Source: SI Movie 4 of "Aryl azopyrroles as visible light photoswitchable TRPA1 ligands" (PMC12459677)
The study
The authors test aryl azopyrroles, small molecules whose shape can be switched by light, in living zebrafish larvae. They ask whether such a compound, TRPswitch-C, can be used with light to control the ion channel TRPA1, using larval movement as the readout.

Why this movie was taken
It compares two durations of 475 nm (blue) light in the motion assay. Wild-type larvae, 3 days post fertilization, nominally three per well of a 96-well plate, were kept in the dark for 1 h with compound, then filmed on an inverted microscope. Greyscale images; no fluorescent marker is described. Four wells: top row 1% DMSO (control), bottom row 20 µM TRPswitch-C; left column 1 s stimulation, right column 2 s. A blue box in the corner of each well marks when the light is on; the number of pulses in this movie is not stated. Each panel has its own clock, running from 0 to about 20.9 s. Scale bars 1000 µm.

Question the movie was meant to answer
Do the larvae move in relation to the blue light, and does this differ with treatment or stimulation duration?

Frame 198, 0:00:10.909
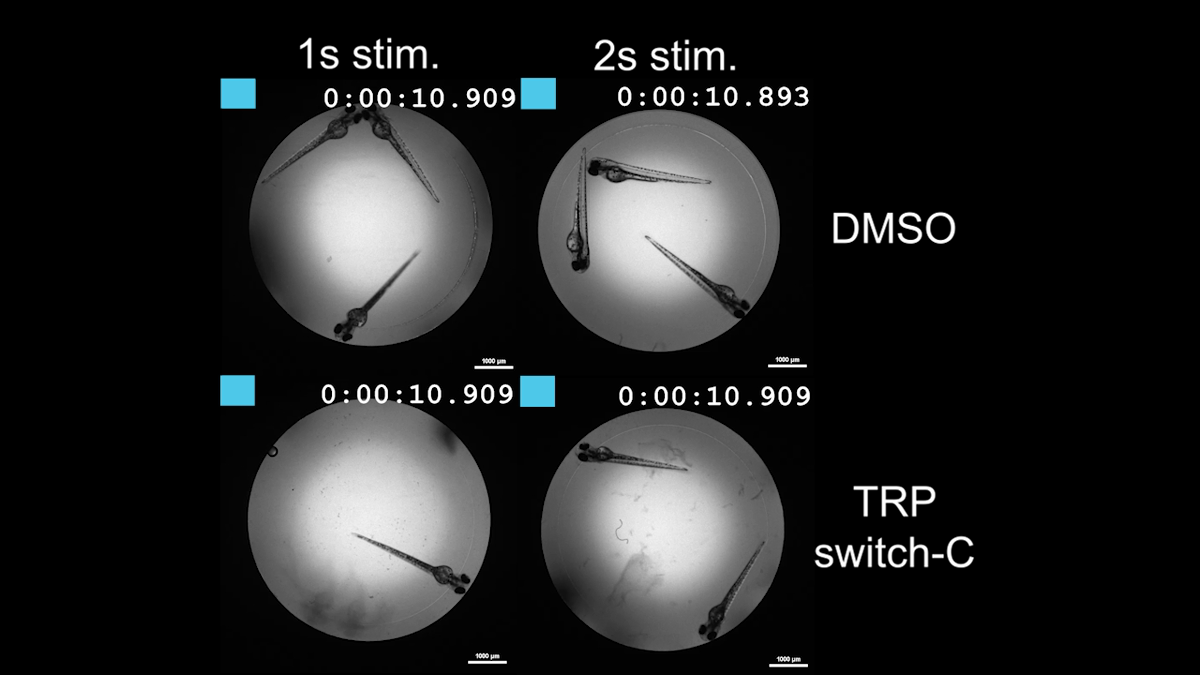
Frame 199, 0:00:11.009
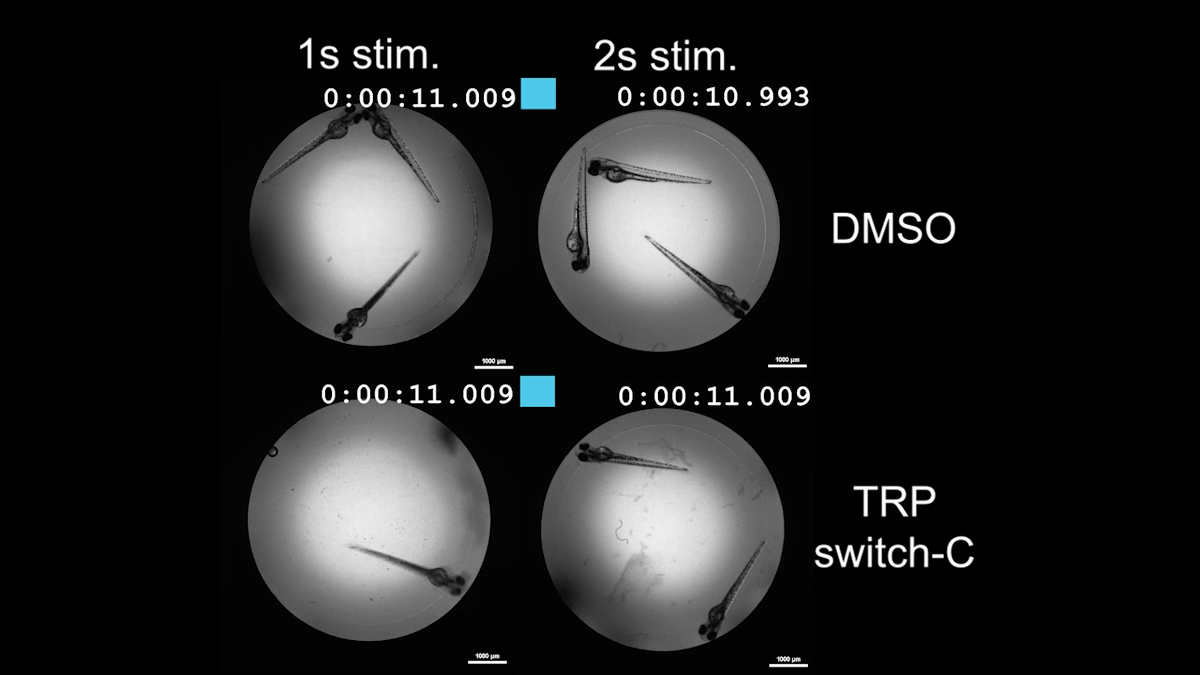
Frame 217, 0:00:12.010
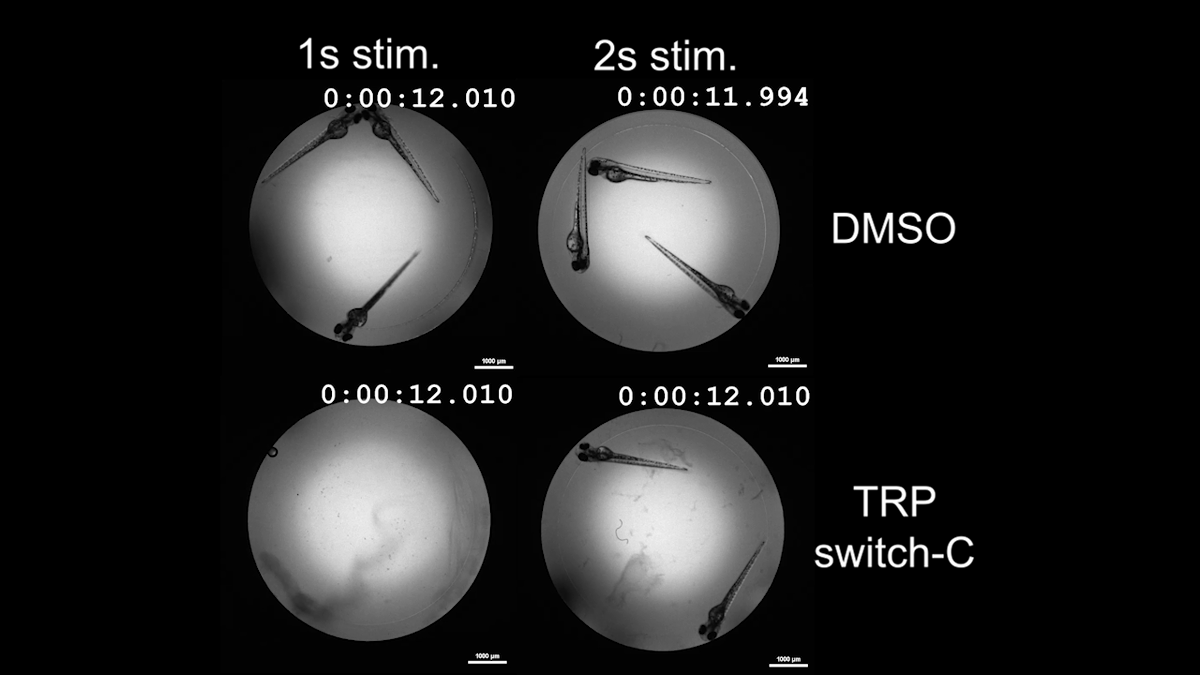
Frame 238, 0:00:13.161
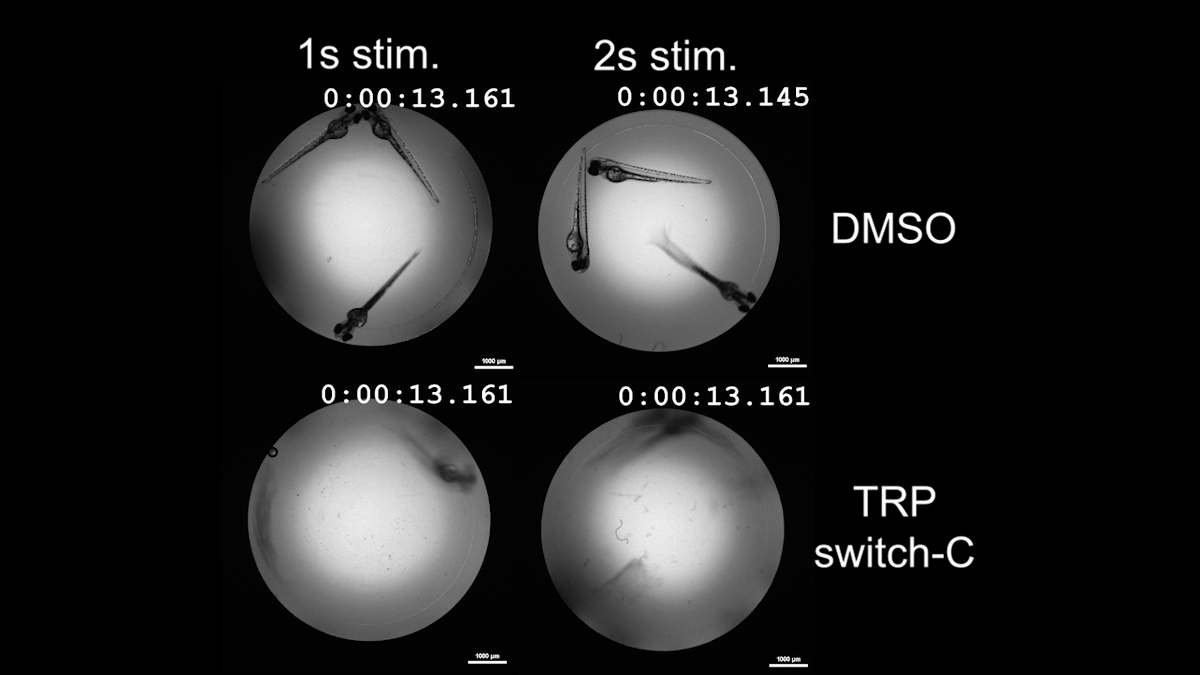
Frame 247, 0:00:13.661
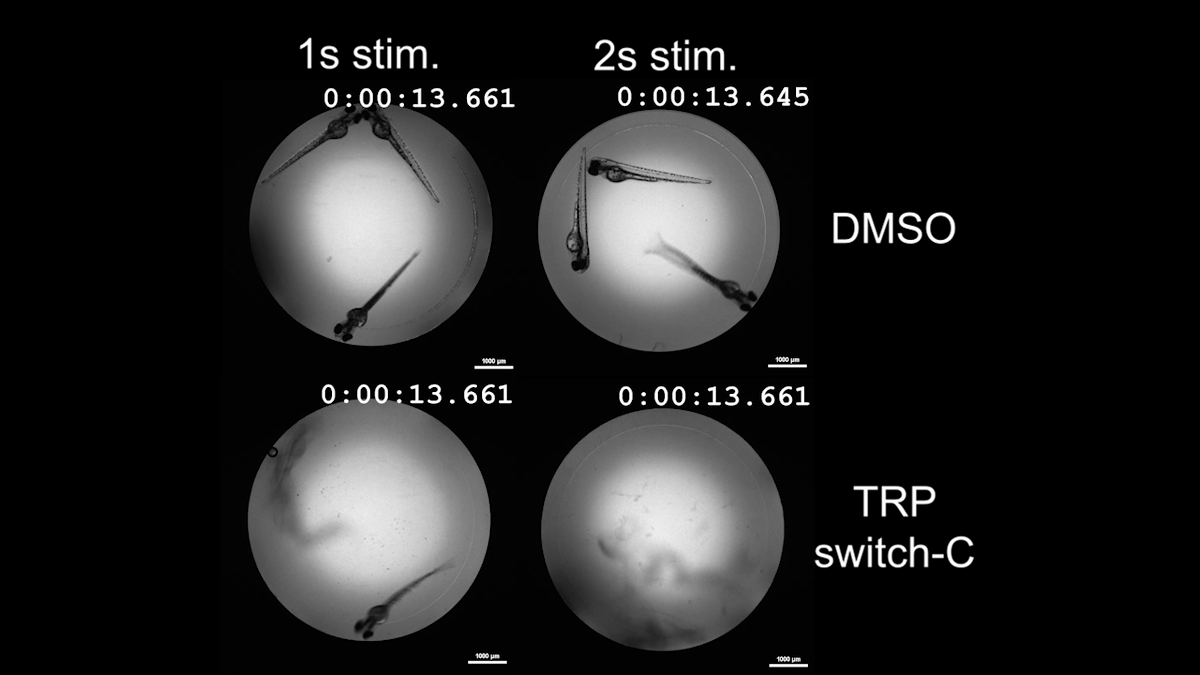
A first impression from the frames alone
Treated larvae stay still through 2 s of light and launch together just after light-off. Seen: both in-focus larvae rest through the whole lit period (about 10.0-12.0 s), then leave their places in the same displayed frame (12.06-12.11 s), about 0.05-0.2 s after the marker disappears. They lay well apart, so one triggering the other is unlikely. Inference: a common cue acted. Options are: light-off seen by the eyes or deep brain; light holding swimming down while on; a light-on photostationary mix of isomers (or direct photo-effect) that limits Trpa1b drive until the light stops; or coincidental build-up to threshold in both. A simple 'more light, more drive' model does not by itself predict waiting for light-off. In the 1 s treated well the first larva launched during light, so light-off is not required in general.

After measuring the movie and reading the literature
Two drugged fish bolt just after blue light
In one well, two drug-treated fish larvae sat still through two seconds of blue light and bolted within the same camera frame about a tenth of a second after it ended, but across ten filmed light pulses only three first bolts came this close to light-off, so a slow drug response with chance timing is the likelier reading and the cause remains untested.

The deciding test, several pulse lengths at one wavelength with larvae housed singly, cannot be run here. What follows separates what is seen from what is inferred.

Seen: in 1 of 1 treated well with a 2 s pulse, 2 of 2 in-focus larvae stayed still through the light and left in one displayed frame, 219, 0.05-0.10 s after the first unlit frame. The marker agrees with the measured brightness.

The joint launch is not strictly simultaneous. In frame 219 the lower larva keeps 23% of its resting image and the upper 76%, so the lower probably left about 25 ms earlier, if exposure fills the frame. They were 2.7 mm apart in a 6 mm well. The reader's view that one triggering the other is unlikely is therefore not secure, though triggering is equally unproven.

The contrast with the 1 s well fails. That panel is the same recording shown as 390 nm in Movies 2 and 3 (8 of 8 frames matched), and its light leak fits 390 nm. Its early launch, 0.65 s after onset, probably reflects wavelength.

Movie 3 gives nine treated 1 s pulses in three wells. First launches fall in light in 4, at light-off or about 0.1 s after in 2 (both 440 nm), and 0.3-0.75 s after in 3. With the 2 s well, 3 of 10 fit light-off and 7 do not. No DMSO well launched at light-off (0 of 10 endings), nor mutant treated larvae (0 of 3, at 390 nm only).

Measurements against my reading: the two clean 475 nm latencies, 0.85 and 1.5 s, are both shorter than 2.1 s. Only pulse 1 (about 1.75 and 3.3 s) brackets it, and those larvae drifted beforehand. Their motion paused in the light and returned near light-off, although they paused at other times too. The 440 nm launches favour an offset role.

Inferred, about 60%: drive that starts at onset from weakly absorbed light, builds slowly, outlasts the pulse, and here reached threshold near light-off by chance. The paper offers low absorbance for the larger response to 2 s (Fig. 5B) and scores only the 5 s after light; it reports no launch times in what I read. The nearest opened work, on optovin (PMC5605526), found response time from onset unchanged between 30 and 1000 ms pulses. New here is one well's timing. Light-off sensing, suppression by light, or a vibration at the filter change remain possible. The reused panels should be noted by anyone using Movie 4 to compare pulse lengths.

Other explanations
1. Light-off sensed by eyes or deep brain, alone or sensitised by drug (about 12%). For: 3 of 10 treated pulses. Against: 7 of 10 treated pulses; no launch within 0.2 s of light-off in DMSO wells (0 of 10 pulse endings, of which 4 at 475 nm; the 2 s DMSO well first moves about 0.5 s after) or in mutant treated larvae (0 of 3, 390 nm only). Drug sensitisation is not tested by these controls.
2. Blue light holds swimming down while on (about 6%). For: stillness here; the pause in 475 nm pulse 1. Against: 1 of 3 475 nm pulses launched during light.
3. Photostationary mix or direct photo-effect limiting Trpa1b until light stops (about 4%). Against: 4 of 9 launches in light (1 at 475 nm); 450 and 495 nm spectra show strong Z formation. 475 nm was not measured.
4. Mechanical cue from a filter or shutter change at the switch (about 10%). The Methods give different filter settings with and without stimulation. Undrugged larvae did not react (0 of 10); drugged larvae may be more excitable. Untested.
5. Neighbour startle as sole explanation of togetherness: compatible with any of the above; supported only by the ~25 ms order, no contact seen before launch.
6. Marker, editing or compression artefact (about 2%). Against: checks.
Remainder unexplained, about 6%.

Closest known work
PMC5605526 (opened, passages; nearest): optovin with zTrpa1b, 3 dpf larvae. Initial response time from pulse onset did not differ between 30 and 1000 ms (Fig. 1g, n = 21 and 25), response probability grew with duration, motion outlasted light by about 2 s. Same: channel, age, light-motion assay. Different: optovin, violet at 1.56 mW/mm2 (about 100 times the 14.46 uW/mm2 here), millisecond latency, no 475 nm.
PMC12459677 (source, opened): same compound and assay; no launch timing.
The TRPswitch-A/B paper (JACS 2020) is cited by the source and was not opened. PMC5912907, PMC8590009, PMC13668874 and PMC4492954 were seen only as search openings.
Left as new: one well in which two larvae given TRPswitch-C launch about 2.1 s after onset of 475 nm light, just after it ends.

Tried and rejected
Marker mismatch: rejected by brightness step. Frozen frames: noise differences stay at baseline. Hidden small movements during light: the rise in regional difference follows the brightness step and ends with it. Third out-of-focus larva: probe regions fell outside the well or were ambiguous, not measured. Chance of coincidence not calculated: too few independent wells. Not run and not possible here: pulse-length series at fixed irradiance, single larvae, 475 nm mutants, offset vibration control. Searches gave no closer result.

